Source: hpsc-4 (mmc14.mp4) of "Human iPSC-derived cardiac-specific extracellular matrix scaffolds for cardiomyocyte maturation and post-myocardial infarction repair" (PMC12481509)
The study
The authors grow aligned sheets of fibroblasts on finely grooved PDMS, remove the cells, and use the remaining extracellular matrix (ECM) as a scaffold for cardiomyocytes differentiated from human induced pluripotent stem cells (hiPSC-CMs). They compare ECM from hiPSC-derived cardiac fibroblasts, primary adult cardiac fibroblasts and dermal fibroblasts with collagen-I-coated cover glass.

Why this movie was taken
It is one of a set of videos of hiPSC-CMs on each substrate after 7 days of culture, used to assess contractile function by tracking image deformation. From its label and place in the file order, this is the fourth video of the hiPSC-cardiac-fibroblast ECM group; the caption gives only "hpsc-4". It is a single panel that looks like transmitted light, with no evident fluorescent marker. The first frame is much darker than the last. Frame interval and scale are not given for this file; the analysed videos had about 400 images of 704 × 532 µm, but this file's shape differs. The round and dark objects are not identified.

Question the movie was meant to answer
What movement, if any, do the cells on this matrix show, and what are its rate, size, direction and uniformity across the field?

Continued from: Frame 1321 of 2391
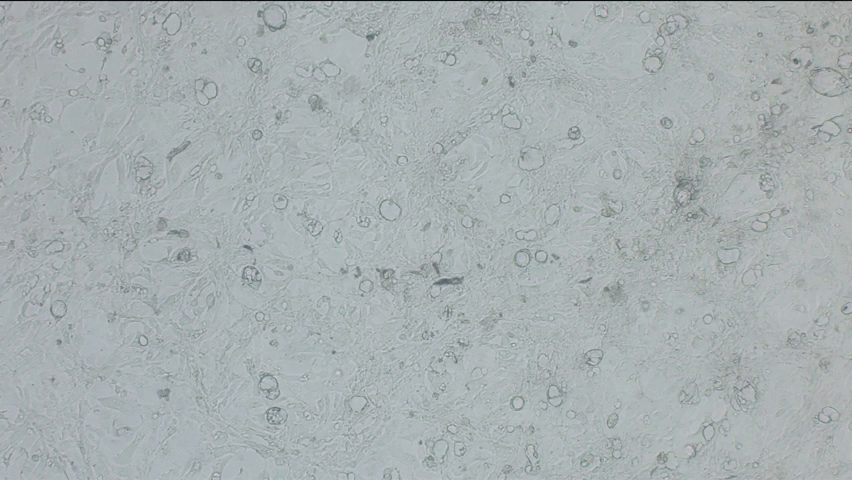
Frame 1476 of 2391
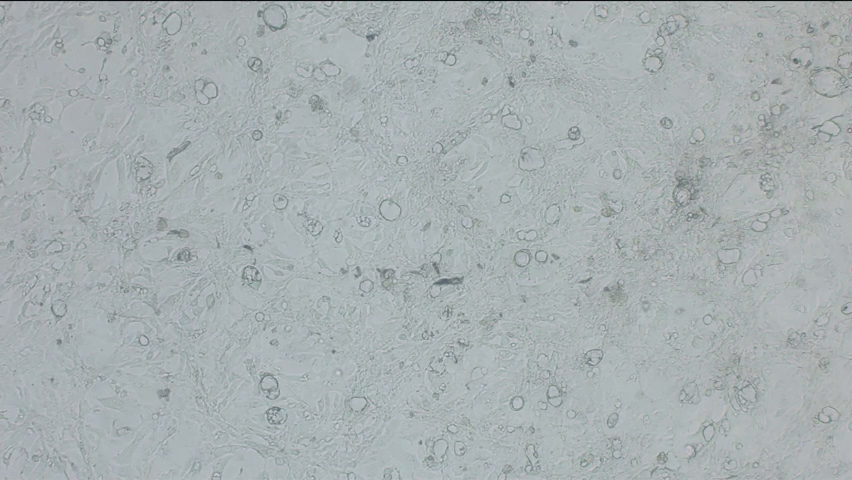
The cardiomyocyte layer beats three times, near frames 1357, 1393 and 1433, and a fourth contraction begins just as the interval ends. The spacings of about 36 to 44 frames lie at the short end of the range seen so far. Modest beat-to-beat variation of this kind is common in spontaneously firing cells, whose diastolic depolarisation is not perfectly timed.

In the left-centre of the field, the large round body and the string of small beads near it are drawn slightly at each beat, while the paired-lobed body stays almost fixed. The broad, flat cells between them move with the layer by a small fraction of their width, so their outlines look unchanged at a glance. Their motion is still cyclic and repeats from beat to beat, which distinguishes it from jitter. The repeated recovery of the same rest position shows that calcium removal and elastic recoil are completed before the next excitation.

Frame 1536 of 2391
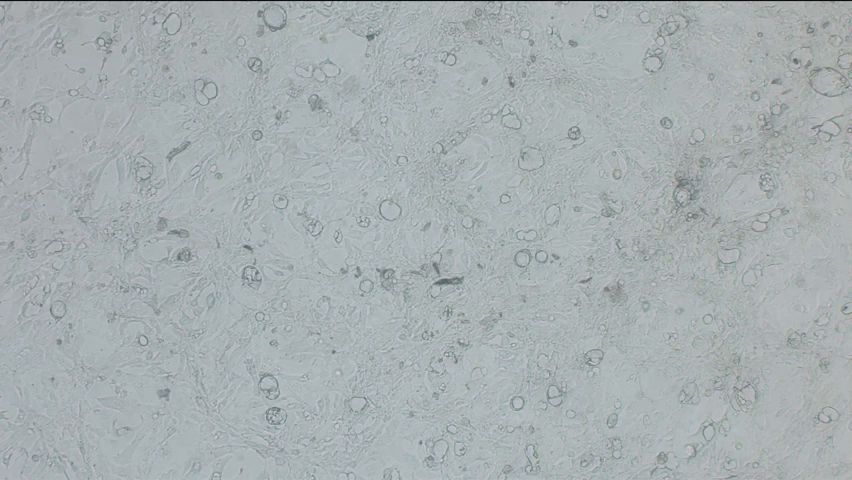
The cardiomyocyte layer completes one beat at the start of this stretch, rests, and then makes another from about frame 1517, which has relaxed by the end. The whole twitch, from first movement to near-complete release, takes about 20 frames, followed by a further slow settling, in a cycle of about 40 to 45. The layer is therefore clearly deformed for about a quarter to a third of the time. If recording is near 30 frames per second, which is unconfirmed, the twitch lasts a little over half a second, in keeping with the several hundred milliseconds typical of these cells.

The three-lobed body, the partitioned body and the large round body all take part, but by small amounts, and the spindle-shaped dark body hardly moves.

Near the large round body, a string of small beads leads to a lumpy body, perhaps a fragmented cell. The beads shift with each beat while the lumpy body stays nearly still, so the string is probably attached to moving cells and not blebbing.

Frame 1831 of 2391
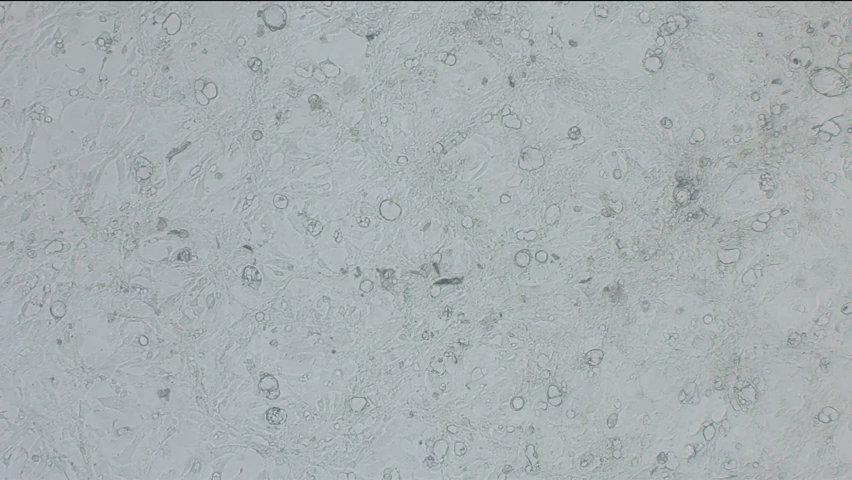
The cardiomyocyte layer beats six times, with upstrokes near frames 1565, 1613, 1657, 1705, 1753 and 1793, and is at rest at the end, about to fire again if the rhythm holds. Neither the spacing nor the size of the beats shows a trend so far, so there is no sign of fatigue or run-down in excitation, calcium cycling or force.

The tailed body on the left again gives the largest single displacement. Together with the elongated oval body above it, it shows real local shortening: the distance between the two falls by about 1.5% at each beat. Most other pairs of bodies change their spacing by half a percent or less, in shortening or in lengthening.

Displacement is not the same as force. Cells anchored to a stiff support can build tension while shortening little, so these small excursions need not mean weak myofibrils.

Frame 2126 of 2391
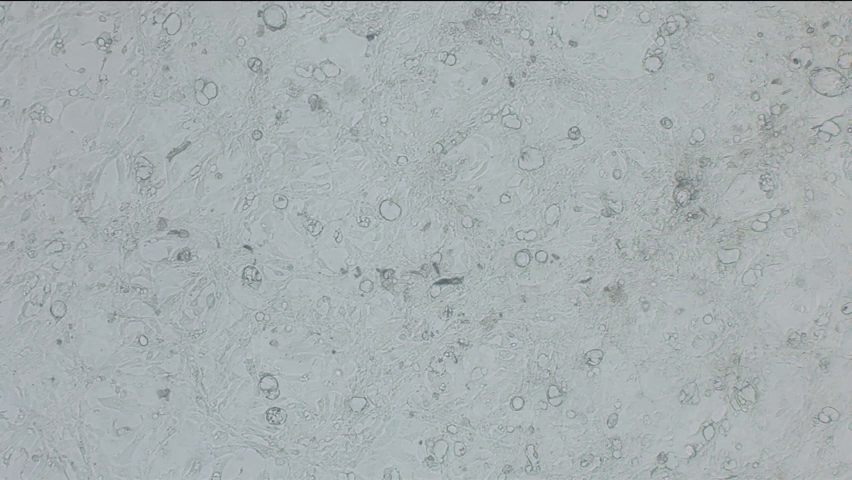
The cardiomyocyte layer beats seven more times, with upstrokes near frames 1841, 1885, 1933, 1973, 2021, 2065 and 2113, and the last is relaxing as the interval ends. Beat size remains even.

The timing across the field is close. Sites on the left, in the centre and on the right start to move within about six frames of one another, with no consistent order from one side to the other that can be resolved. A wave of excitation through gap junctions could cross this small field within a frame or so, so the movie cannot show its direction. In other hiPSC-cardiomyocyte sheets, excitation travels one way while contraction begins at several sites [PMC7511828], which would fit the scattered pattern here.

On the left, the beaded string and the partitioned body move, while the paired-lobed body and the lumpy body barely do. The dark-rimmed cluster farther right remains a quiet spot in a beating layer. The rhythm shows that excitation and coupling work; the unevenness may come from patchy cardiomyocyte density, matrix stiffness or anchorage.

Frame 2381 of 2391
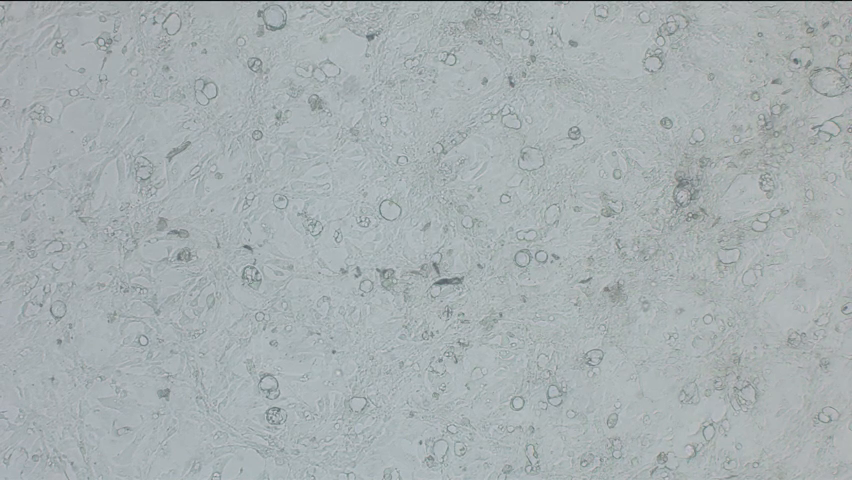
The cardiomyocyte layer ends the recording still beating. It makes six beats in this stretch, the last with an upstroke near frame 2365, and that beat has nearly relaxed. Over the whole recording about 52 upstrokes are counted, on average 45 frames apart with a standard deviation of about 3 frames, and beat size varies by only about 7%. The rate in real time cannot be fixed without a confirmed frame interval.

In the centre of the field, thin streaks converge on a granular knot, and an oblique band carrying a row of small rounded bodies runs from it towards a lobed body. The knot moves very little, while the row lengthens by less than about 0.2% at each beat. If the knot is a shared anchorage, opposing pulls may balance there; if it is a cell cluster, it either contracts weakly or is held from all sides.

The movie's answer is a regular, small, nearly synchronous beat without one shared direction. Shortening at one site stretches another. What limits the amplitude, whether force, stiffness, anchorage or cardiomyocyte number, remains unknown.

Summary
The system is a layer of hiPSC-derived cardiomyocytes, probably with some non-myocytes, on matrix left by hiPSC-cardiac fibroblasts. It beats throughout the recording. In such cells generally, an action potential raises cytosolic calcium, myosin shortens the cell, integrins pass the pull to the matrix, and gap junctions spread the beat. Only the mechanical end of this cycle is visible here.

The recording opens in a contraction that relaxes by about frame 50. The first complete beat runs from about frame 77 to 97, and about 52 upstrokes follow between frames 85 and 2365. Each beat rises in about ten frames, stays near its peak briefly, releases quickly and then settles slowly. The layer returns to nearly the same resting position, with no lasting shortening or detachment. The movement is so small that single views look still. From frames 36 to 121 the picture also brightens and sharpens, which is an optical change and not cell spreading.

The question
The movie answers the question well for rhythm and uniformity, and partly for size. The beats come on average 45 frames apart (standard deviation about 3, range about 36 to 50) and the layer is clearly shortened for about a quarter of each cycle. At 30 frames per second, which is unconfirmed, that would be about 40 beats a minute. Beat size varies by about 7% and does not decline. The largest clear displacement, of a tailed round body on the left, is about 6% of that body's width, and the spacing to its neighbour shortens by about 1.5%. Most other spacings change by half a percent or less. Similar hiPSC-cardiomyocytes on such matrix showed a strain of about 0.005 and 3.26 s per beat [PMC10669368]. No scale is given, so absolute distances cannot be assigned. There is no common direction: some sites shorten while neighbours stretch. Distant sites start within about six frames of each other, so timing is nearly uniform, while amplitude is not: patches on the left move most, and the dark-rimmed cluster, the dark spindle-shaped body and the granular knot hardly move. One field cannot show whether the matrix causes the small amplitude.

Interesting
1. This field moves less than two other fields of the same group. Typical displacement is about a third of that in the hpsc-1 and hpsc-3 movies, which beat about every 54 frames, and its streaks share one axis less strongly. Poor local alignment may make cells pull against each other and cancel. Confidence is high for the smaller movement, provided the movies share one magnification, and low for the cause. Staining fibronectin or collagen with α-actinin and mapping orientation against strain in the same field would test this.

2. Some structures stay almost fixed in a beating layer: the dark-rimmed cluster, the granular knot and the oblique band. They could be stiff anchorages, non-contractile clumps, or points where opposing pulls balance. Confidence is high that they move little and low on why. Cardiac troponin T, vimentin and vinculin staining, with traction measurement, would separate these.

3. Many rounded bodies are thin-walled or internally partitioned, persist throughout, and are carried along by the beat. They could be vacuolated, swollen or dying cells, or debris attached to the layer. Confidence is high that they persist and that many are attached, and low on identity. Membrane and nuclear dyes, annexin V and a viability stain, with focal sections, would separate them.

